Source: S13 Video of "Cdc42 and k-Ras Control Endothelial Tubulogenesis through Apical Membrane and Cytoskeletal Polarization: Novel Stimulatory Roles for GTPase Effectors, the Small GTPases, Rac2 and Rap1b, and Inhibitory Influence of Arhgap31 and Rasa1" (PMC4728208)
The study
The authors put human umbilical vein endothelial cells (HUVECs) as a suspension into 3D collagen type I gels and ask which small GTPases, their effectors and their GTPase-activating proteins matter for how these cells form lumens and tubes. Individual genes are knocked down with siRNA before the cells are placed in the gel.

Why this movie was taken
It is one of a set of real-time movies comparing control siRNA cells with cells given siRNAs against single genes or pairs of genes. Here the cells were treated with an siRNA against the small GTPase Rap1b. The cultures are serum-free and driven by defined growth factors (the 'Factors': SCF, IL-3, SDF-1α, FGF-2 and insulin). Single panel, greyscale transmitted light microscopy, 20X objective, no fluorescent marker; cells lie at different depths, so some are out of focus. Filmed over 72 h; the video plays at 7.7 frames/s. No clock or scale bar is visible in the frames supplied, and the frame interval is not stated.

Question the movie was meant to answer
How do endothelial cells treated with Rap1b siRNA behave in a 3D collagen gel over 72 h, in movement, contacts with each other and any multicellular or lumen structures?

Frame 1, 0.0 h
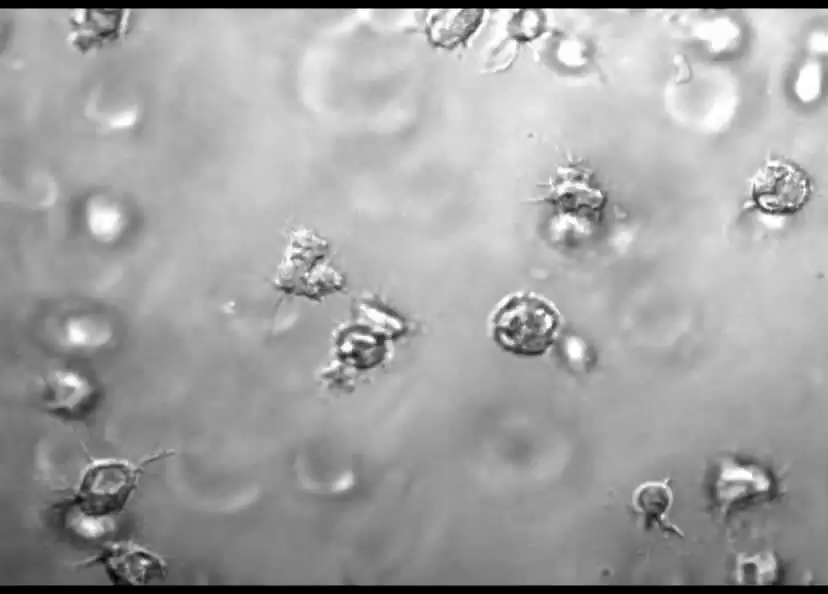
Human umbilical vein endothelial cells sit scattered through a collagen I gel, where they have to build vessels from single cells. From other work, they grip collagen through integrins such as α2β1. Cdc42 and Rac1 then drive protrusion, vacuole trafficking and apical membrane assembly, while MT1-MMP clears matrix so that neighbouring cells can meet and share a lumen. The serum-free Factors sustain survival and morphogenesis. Rap1b normally supports integrin activation and VE-cadherin junctions and helps set endothelial polarity, so its siRNA could weaken matrix grip, cell-cell contact or lumen expansion; the related Rap1a may partly compensate.

The cells are at an early stage, mostly still round and separate or in groups of two or three, with no tube or shared lumen visible. Several have begun to probe the collagen with fine spikes, and one extends a longer, thin process, so protrusion can start despite the siRNA treatment. Others remain smooth-edged. Some in-focus cells have compartments in their interior, which may be early vacuoles, though transmitted light cannot separate these from folded membrane or organelles. Ragged, lobed cells could be blebbing or spreading, or beginning to die. Cells that look blurred or ring-like lie at other depths, so apparent contacts with them may be only overlap.

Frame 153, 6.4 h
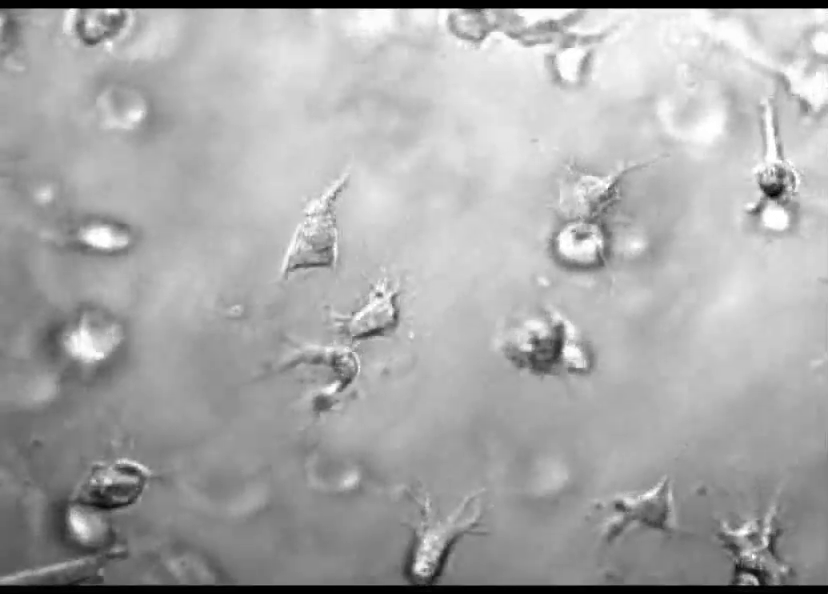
The endothelial cells are moving from all-round probing to polarised invasion, so Rap1b siRNA has not blocked their traction on collagen. The ragged body left of centre looks like two cells pressed together: one grows a leading process by about 2 h, while the other briefly trails a thin thread to the central pair. By 6.4 h they are drawn out into a single wedge, which favours spreading over death. The cell at far right stays rounded for over 4 h, then sends out a thick, straight process within about 2 h while its body shrinks. Another arrives from below led by branched protrusions. Probably Rac1/Cdc42-driven actin pushes, integrins grip, and MT1-MMP opens a path; Rap1a or residual Rap1b may be enough for this.

Contacts look less stable. The thread to the central pair is lost by about 2.7 h. At lower right, a small cell stretches into a spindle reaching its neighbour around 4–5 h, then shortens and pulls away, and the central group loosens. Weakened VE-cadherin adhesion could explain this, but so could ordinary exploration. The internal compartments have not enlarged into a clear lumen.

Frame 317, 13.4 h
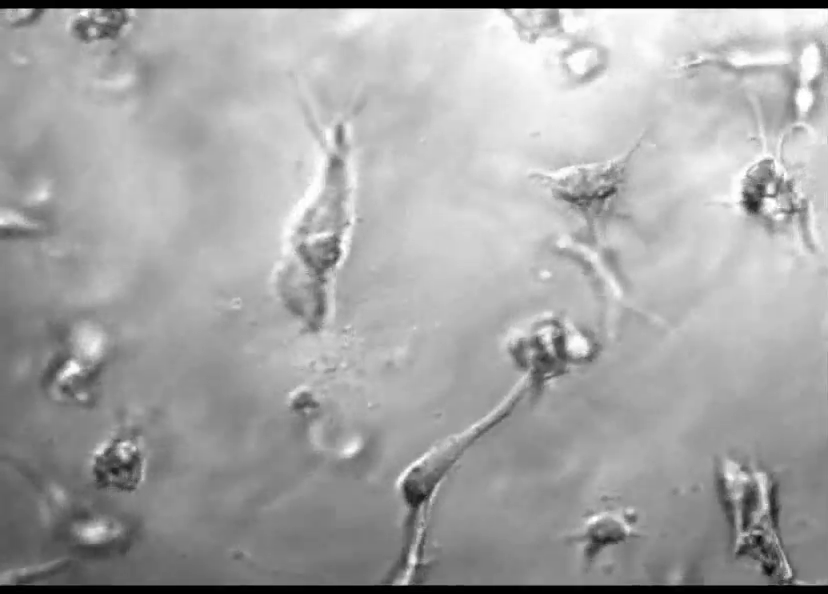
The endothelial cells are now turning exploration into cell-cell assembly, so the earlier loosening of the central group was not lasting. The wedge stretches and forks its leading end by 7.6 h. The process of one neighbour reaches its rear at about 8–9 h, and the other neighbour joins near 9.6–10 h. Under that pull the wedge parts into two bodies by 10.4 h, confirming it was a pair; they close up again by about 11.2 h while the second neighbour rounds up beside them. By 13.4 h all appear to form one elongated cord, with granular fragments left along their former position, perhaps shed membrane.

Below, an invading cell tests two branches at 9.9 h. By 12.2 h the left one is gone, while the right has reached the rounded central cell and become a taut bridge. Probably adhesion and tension stabilise the winning branch, so enough junctional and integrin function remains for contact despite Rap1b siRNA.

Other cells keep cycling: the far-right cell withdraws its process by about 9.9 h, then sends out new ones. The rounded central cell shows changing internal compartments, possibly vacuoles, but no shared lumen is evident; its failure to elongate could equally reflect poor health.

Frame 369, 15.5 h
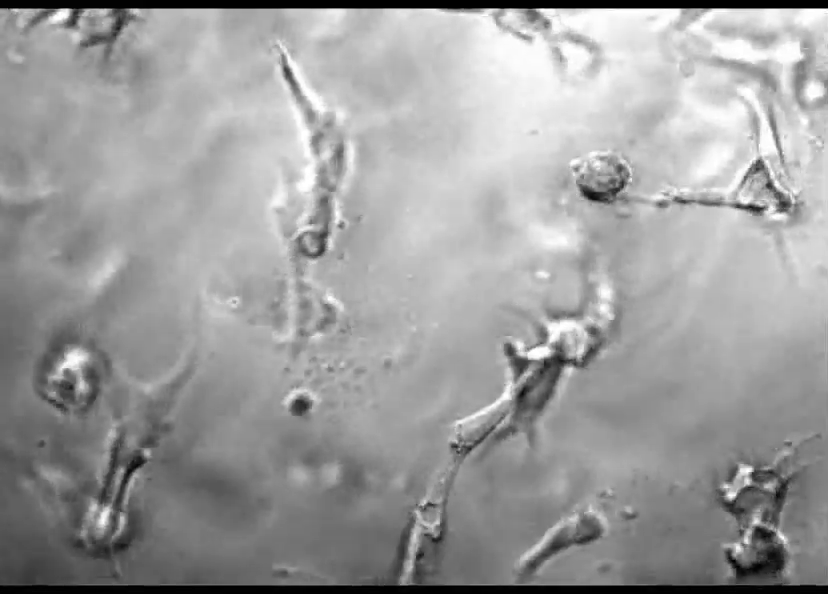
The endothelial cells are extending their contacts, but two cells abruptly give up their spread shape. At the lower end of the left cord a cell is a sphere from about 14.6 to 15.0 h, slips away from its neighbour, then flattens into a ragged, spread form below the cord by 15.5 h. The spiky upper-right cell holds its tapered processes until 14.8 h, is a smooth sphere by 15.1 h and has a lumpier surface by 15.5 h. Such rapid loss of protrusions could be mitotic rounding, with adhesions disassembling and cortical actomyosin tightening, or early apoptosis, but the first cell respreads within half an hour without visible division, so transient loss of adhesion is also possible. The far-right cell extends a branched process that nearly reaches the sphere as its own compact body thins into a triangle, probably Rac1/Cdc42-driven protrusion.

The rounded central cell now spreads and elongates, joining an apparent multicellular chain between the lower invading cell and a thick, out-of-focus process above, which argues against the poor health I suggested. Cells of the left cord are coming apart, so contact has not meant stable cohesion. At lower right, gaps open and close within the group; without depth information, these are not evidence of a lumen.

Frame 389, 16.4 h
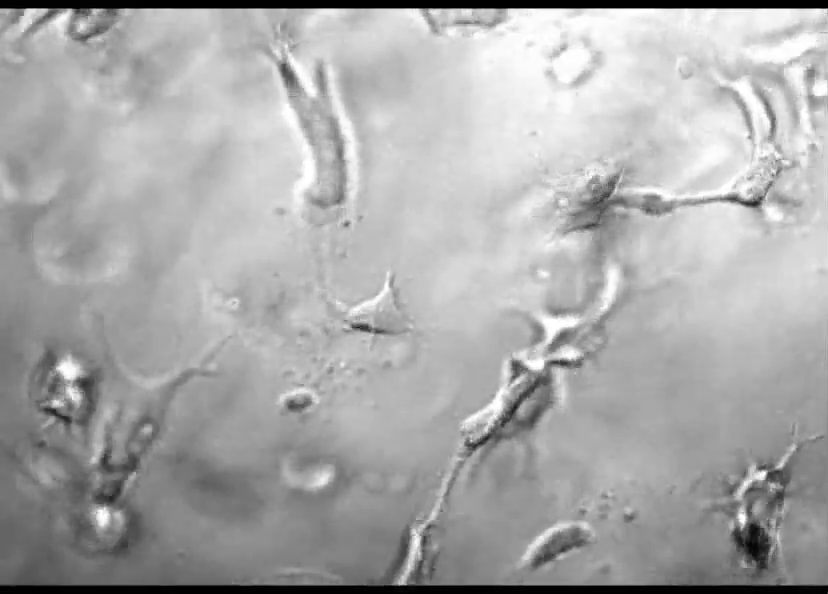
The rounded upper-right endothelial cell is re-engaging the collagen. Its neighbour's process reaches it by about 15.8 h, then the sphere flattens, puts out fine spikes and by 16.4 h spreads into a ragged fan, mainly on the side away from the contact. As with the left-cord cell before it, this recovery weakens the apoptosis reading. Mitotic rounding also lacks support, as no second daughter is visible, though one could lie out of focus. Contact may have triggered polarised Rac1/Cdc42 protrusion, but the timing alone cannot show that. A swelling in the neighbour's process shifts toward the contact, then stalls, probably cytoplasm or an organelle moving in.

The left cord is separating. The respread cell below it condenses into a spiky triangle, tethered to the cord by a strand that fades as the cord's rear retracts and its front forks. Junctions may be yielding to opposing traction, but this cannot be pinned on Rap1b loss. The central chain persists, with no clear lumen.

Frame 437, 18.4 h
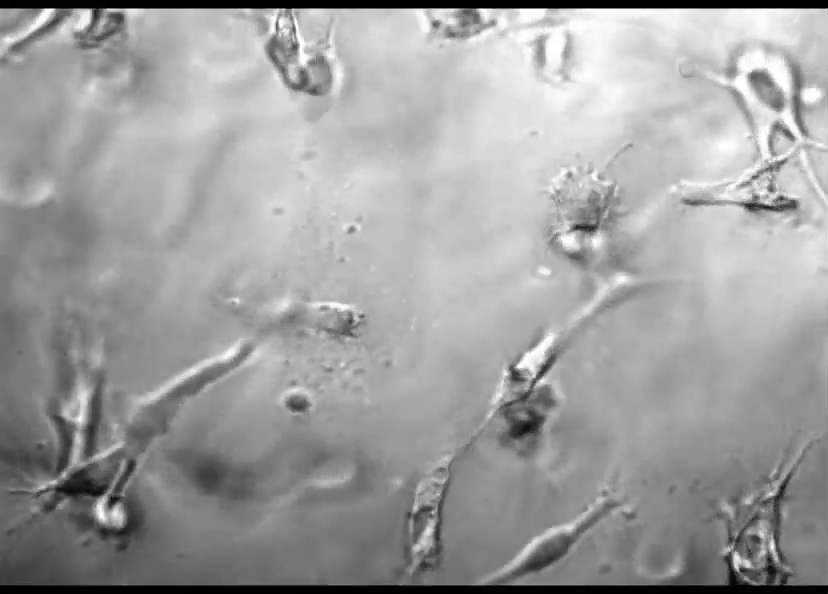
The endothelial cells are exchanging partners: protrusion and traction work, but contacts keep giving way. The upper-right contact I thought might have triggered spreading is gone by 16.7 h. The neighbour's process recoils to a blunt club and shortens, while the ragged cell stretches into a spiky spindle, then compacts into a fan by 18.4 h, close to the central chain's branched upper end. Failed adhesion or simple contact retraction could explain this.

The left cord moves off as its rear stretches to about 17.1 h, then retracts, as expected when actomyosin contraction releases trailing adhesions. The cell it left behind swings round by 18.1 h to meet the lower-left cell, whose fork has become one thick, probably Rac1/Cdc42-driven arm; overlap remains possible.

In the central chain, a cell body slides down the bridge, leaving a thin neck by 18.4 h. Its compartments could be vacuoles. The oval outlined at upper right may be a cell body, not a lumen.

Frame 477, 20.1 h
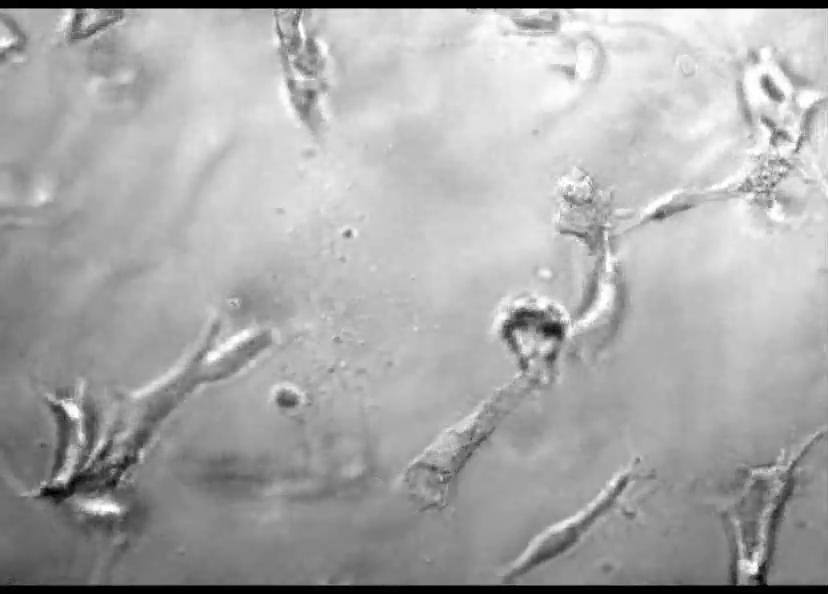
The endothelial cells are breaking one link in the central chain while rebuilding another, so motility still outpaces stable assembly. The body sliding down the bridge pulls free and leaves the field by 19.0 h, making last interval's thin neck a prelude to separation. From the cluster it left, a new process emerges along the same line by 19.3 h and becomes a broad-fronted cell by 20.1 h, possibly reusing a track opened by MT1-MMP. Its partner rounds into a dome; the pale hollow could be a vacuole or a concave edge, not proof of a lumen.

Above, the thick arm gives up its side branch and meets the ragged cell by about 19.0 h. The right-hand neighbour, recently recoiled, regrows its process and reaches that junction by about 19.8 h. The earlier break was therefore not a lasting failure to adhere despite Rap1b siRNA.

The long lower-left arm holds until 19.3 h, then shortens to a forked end, probably as actomyosin pulls it back; the fork may be two adjoining cells.

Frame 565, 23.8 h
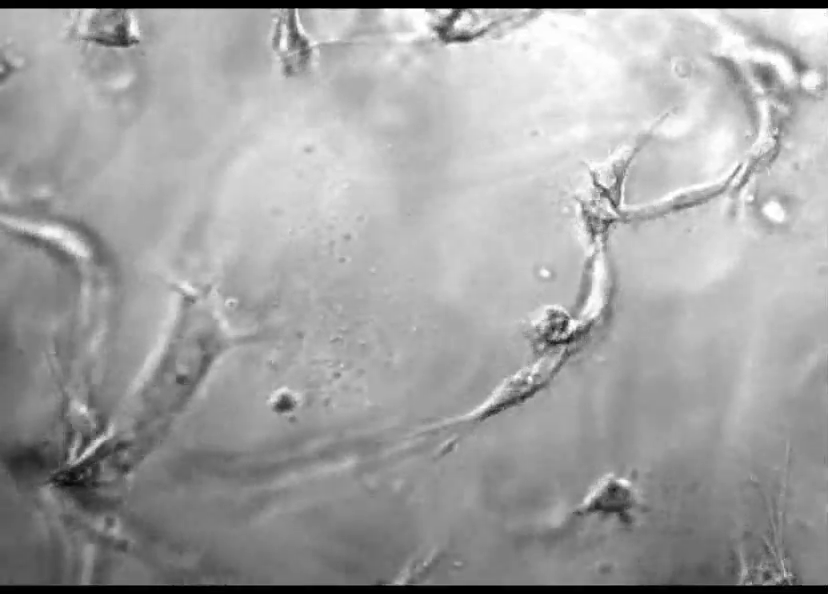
The endothelial cells now hold some links for hours while reforming others, so assembly is gaining on turnover despite the Rap1b siRNA. The ragged cell loses the arm below it by 20.7 h and regains a link within about an hour, by 21.4 h, then elongates and sends a process upward. Its bridge to the right-hand neighbour persists throughout, probably as junctions and actomyosin tension reinforce it.

The broad-fronted cell slides away, draws out a long tether and leaves by 22.6 h, repeating the earlier departure. The dome-shaped cell then elongates along a different line, towards out-of-focus strands on the left; contact there is uncertain.

At lower left, an arriving cell curves down to the cluster by about 23.2 h, and the arm widens and forks. The pale area between its edges could be a flattened cell or an early lumen. A lower-right cell rounds by 22.6 h and respreads by 23.8 h without visible division. Its neighbour's oval compartment, probably a vacuole, does not become a lasting lumen before that cell largely withdraws, leaving fine fibres.

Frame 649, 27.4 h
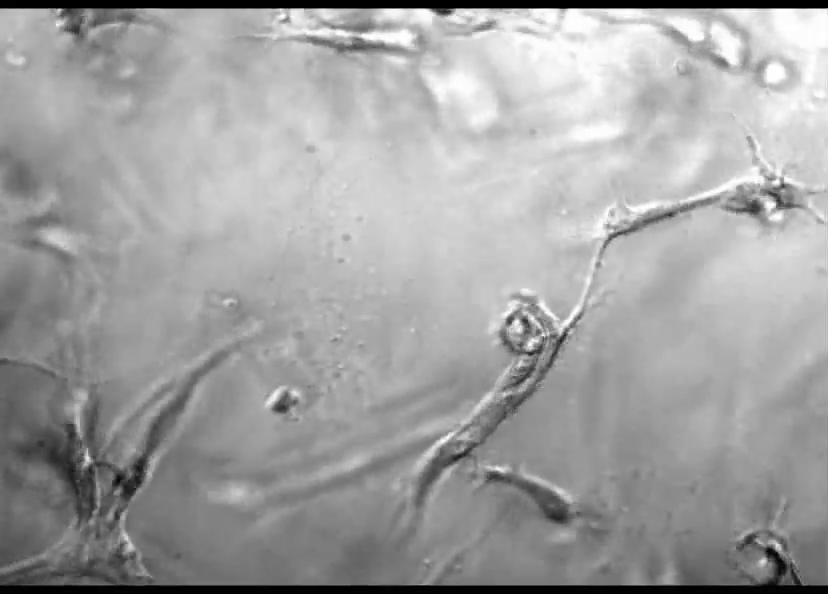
The endothelial cells keep the central chain but shift their mass along it, so connection now outlasts movement despite Rap1b siRNA. The ragged cell withdraws its upward process by 25.0 h and compacts at the corner. Its arm to the rounded cell thins to a taut thread as the cell below thickens into a broad cylinder, probably because cytoplasm is drawn along under actomyosin tension. The bridge to the right-hand neighbour also thins, then refills by 26.8 h, while that neighbour breaks from the thick strand above by about 26.2 h and sends out new spikes.

The cylinder could be a tube starting to open, but its wide, granular body shows no clear continuous lumen. The rounded cell beside it gains ring-like compartments, possibly vacuoles. The lower-right cell polarises toward the cylinder and nearly reaches it; another, at the corner, curls around a hollow of uncertain nature.

At lower left, the widened arm collapses into narrow strands, making my early-lumen reading less likely.

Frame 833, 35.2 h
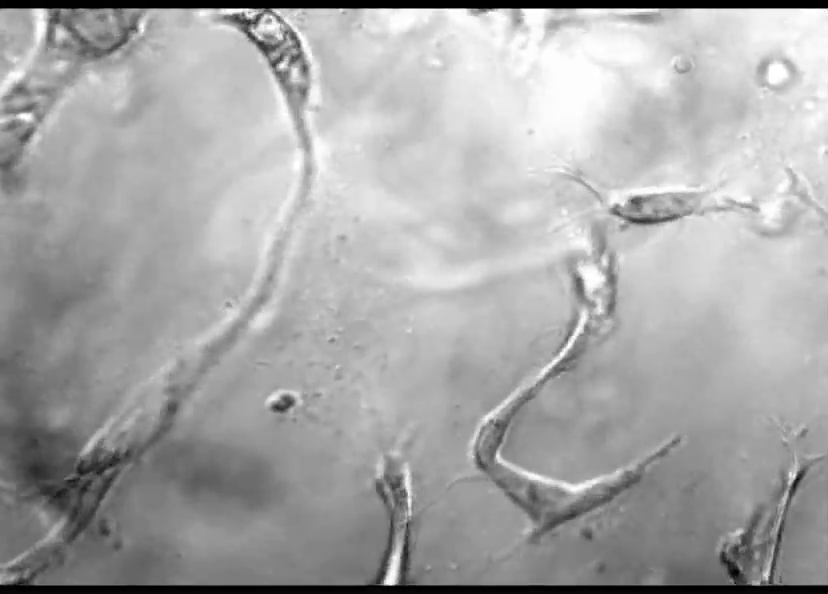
The endothelial cells are building a longer connection on the left while the central chain loses bulk, so my statement that connection now outlasts movement was too strong. The lower-left arm invades upward from about 30 h, and its thin tip reaches the upper cell by 31.7 h. Only then does a cell body travel up the finished link, from 32 to about 33.5 h, drawing out a long process that still reaches the lower-left cluster at 35.2 h. Rac1/Cdc42 protrusion at the front with an adhesive rear would explain this. The upper body now holds several compartments, probably vacuoles, and the upper-left cells thicken around rounded spaces, possible early lumens.

Centrally, the taut thread snaps by 27.8 h, and the rounded cell spreads to meet the right-hand neighbour by 30.0 h. That contact later becomes uncertain as its tip leaves focus. The cylinder narrows into a bent cord, weakening the tube reading; a slit between two strands at 33.7–34.2 h closes by 34.7 h. The lower-right cell joins the cord, while the cell from below withdraws, so Rap1b-siRNA cells still swap partners.

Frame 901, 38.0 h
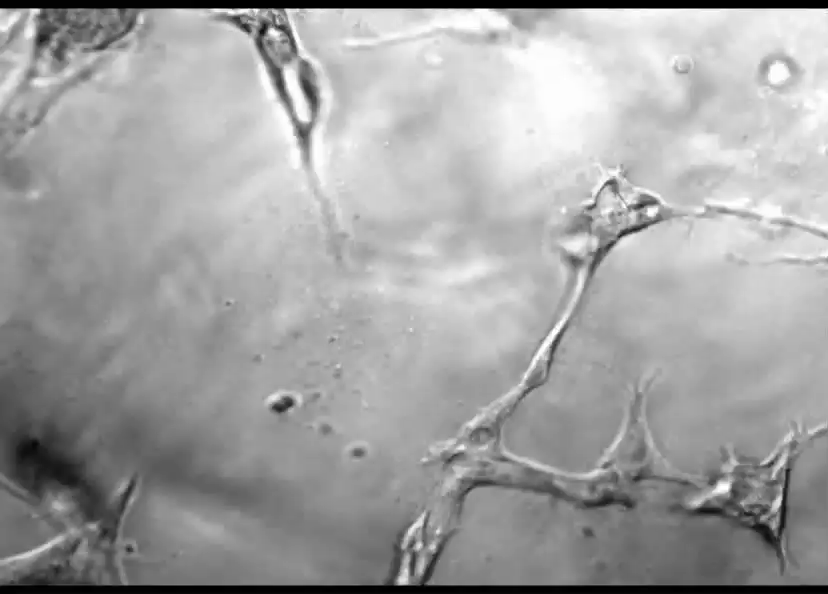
The endothelial cells are trading the long left connection for a branched network on the right, so Rap1b siRNA still permits multicellular assembly. The left link kinks at 35.6 h and parts by 36.6 h. Its lower arm then recoils to the cluster, as expected when a junction yields to actomyosin tension. Above the break, the compartments give way to a long, clear slit by 38.0 h: the best lumen candidate so far, though a large vacuole or a gap between two strands would look the same.

The cell from below, whose withdrawal proved temporary, reaches the bent cord's corner by 36.1 h and drops its other branch, and tension straightens the cord into a three-way node. The cord nearly parts at its upper end at 36.6 h, then rejoins. Its right arm grows a fingered tip, probably Rac1/Cdc42-driven, which splits; one branch meets the lower-right cells by about 37.1 h. The upper cell rounds up at 36.6 h, then respreads and joins a process arriving from the right by 37.6 h.

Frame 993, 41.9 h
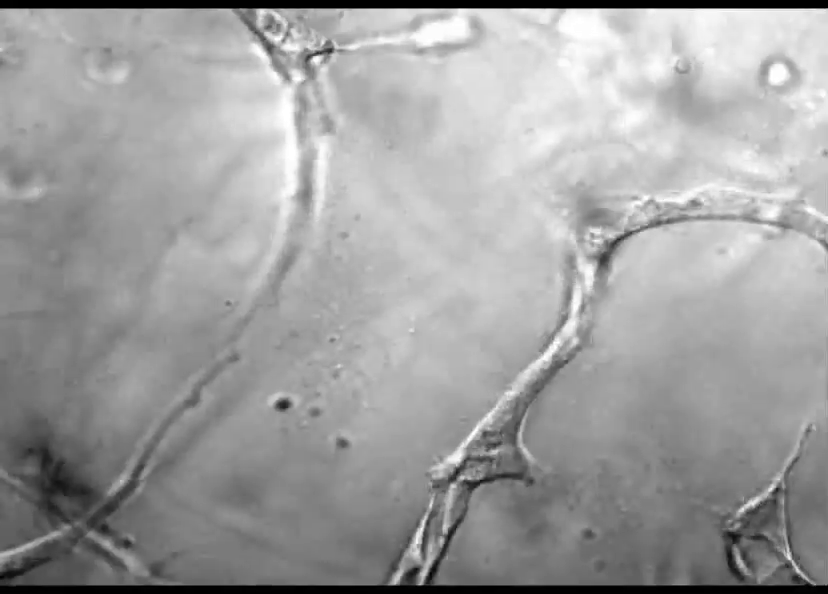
The endothelial cells are consolidating into two long cords, dropping a side branch and rebuilding the left link, so Rap1b siRNA still permits repeated reconnection. At upper left, the slit narrows and is lost by 39.3 h as its cell shortens and joins the process on its right, weakening my lumen reading. From 40.0 h that cell sends a thick extension downward while the lower-left arm regrows toward it, and the two appear joined by 41.9 h. They probably reuse a track cleared by MT1-MMP, though guidance by tension-aligned collagen would look similar.

On the right, the node's side arm loses the lower-right cells by about 38.7 h and retracts to a stub, leaving them separate. The cord it feeds fans fine spikes into the gel, then smooths. Its narrow upper junction survives and refills by 41.9 h, while the upper cell spreads into a thick arch, probably as cytoplasm flows along the bridge. Parallel edges suggest tubes, but no continuous lumen is clear.

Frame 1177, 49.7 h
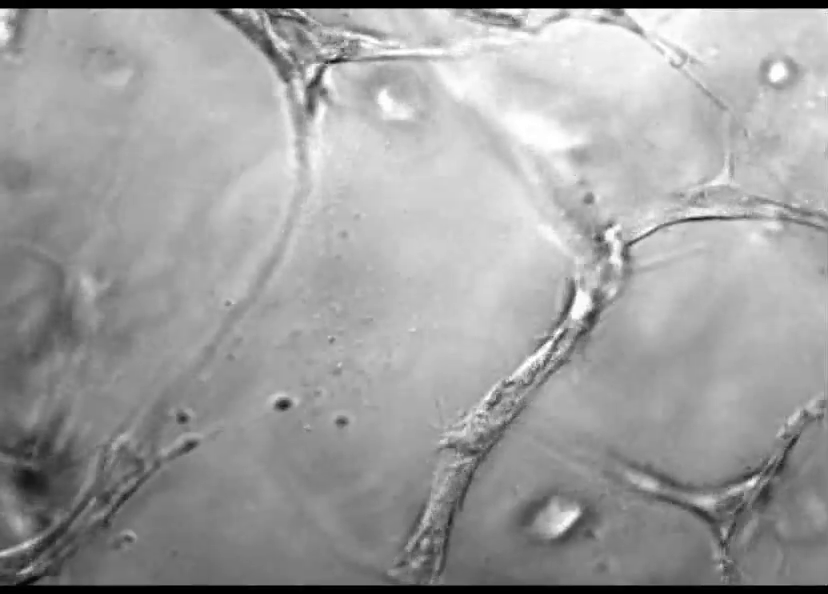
The endothelial cells are closing separate cords into a wider, polygon-like network, so Rap1b siRNA still permits long-range reconnection. The left link I called rebuilt did not last: its lower arm recoils from 43.2 h and the upper arm is a blunt stump by 44.5 h. That stump splits into two prongs by about 45.1 h, keeps advancing as one of them takes over, and reaches the lower-left cells by 47.1 h. A thick cell body passes down it as it goes, leaving a thin strand behind, probably through front protrusion and actomyosin-driven rear contraction.

On the right, the arch cell raises a spike by 47.1 h that meets a thin process from the top cells by 48.4 h. Both sides protrude, and the thread persists. An out-of-focus strand also approaches the corner, where cell material piles up as the arch's near end thins, probably redistributed cytoplasm or a migrating cell.

The main cord absorbs its side stub and thickens, but remains granular without a clear lumen. The lower-right cells send an arm toward it; contact is uncertain.

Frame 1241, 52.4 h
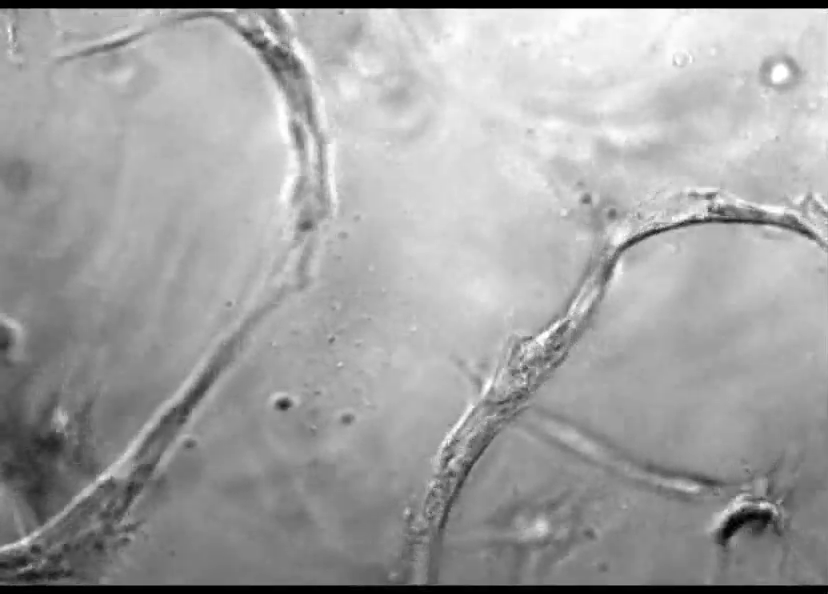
The endothelial cells are pruning side connections and concentrating their mass in two long cords, so my polygon-like network was short-lived. On the right, the arch cell's thread to the top cells breaks by 50.2 h and both ends retract; the out-of-focus strand to the corner also fades by 51.0 h, though it may only have left focus. On the left, the upper cell withdraws its rightward process as its body slides down the thin strand, while the lower-left cell pushes up, and the two meet by about 52 h. Probably Rac1/Cdc42 protrusion along an existing path is paired with actomyosin-driven rear release.

The corner's piled-up material moves down the main cord and gathers as a granular swelling, suggesting a cell migrating along it. A gap at the corner at 51.0–51.5 h closes by 51.9 h, so it was not a stable lumen. The parallel edges in the left cord could be a slit or two cells side by side.

The lower-right cell drops its other branches and rounds up, but its arm still appears to reach the main cord. Rap1b siRNA cells thus still sustain cords, without a clear lumen.

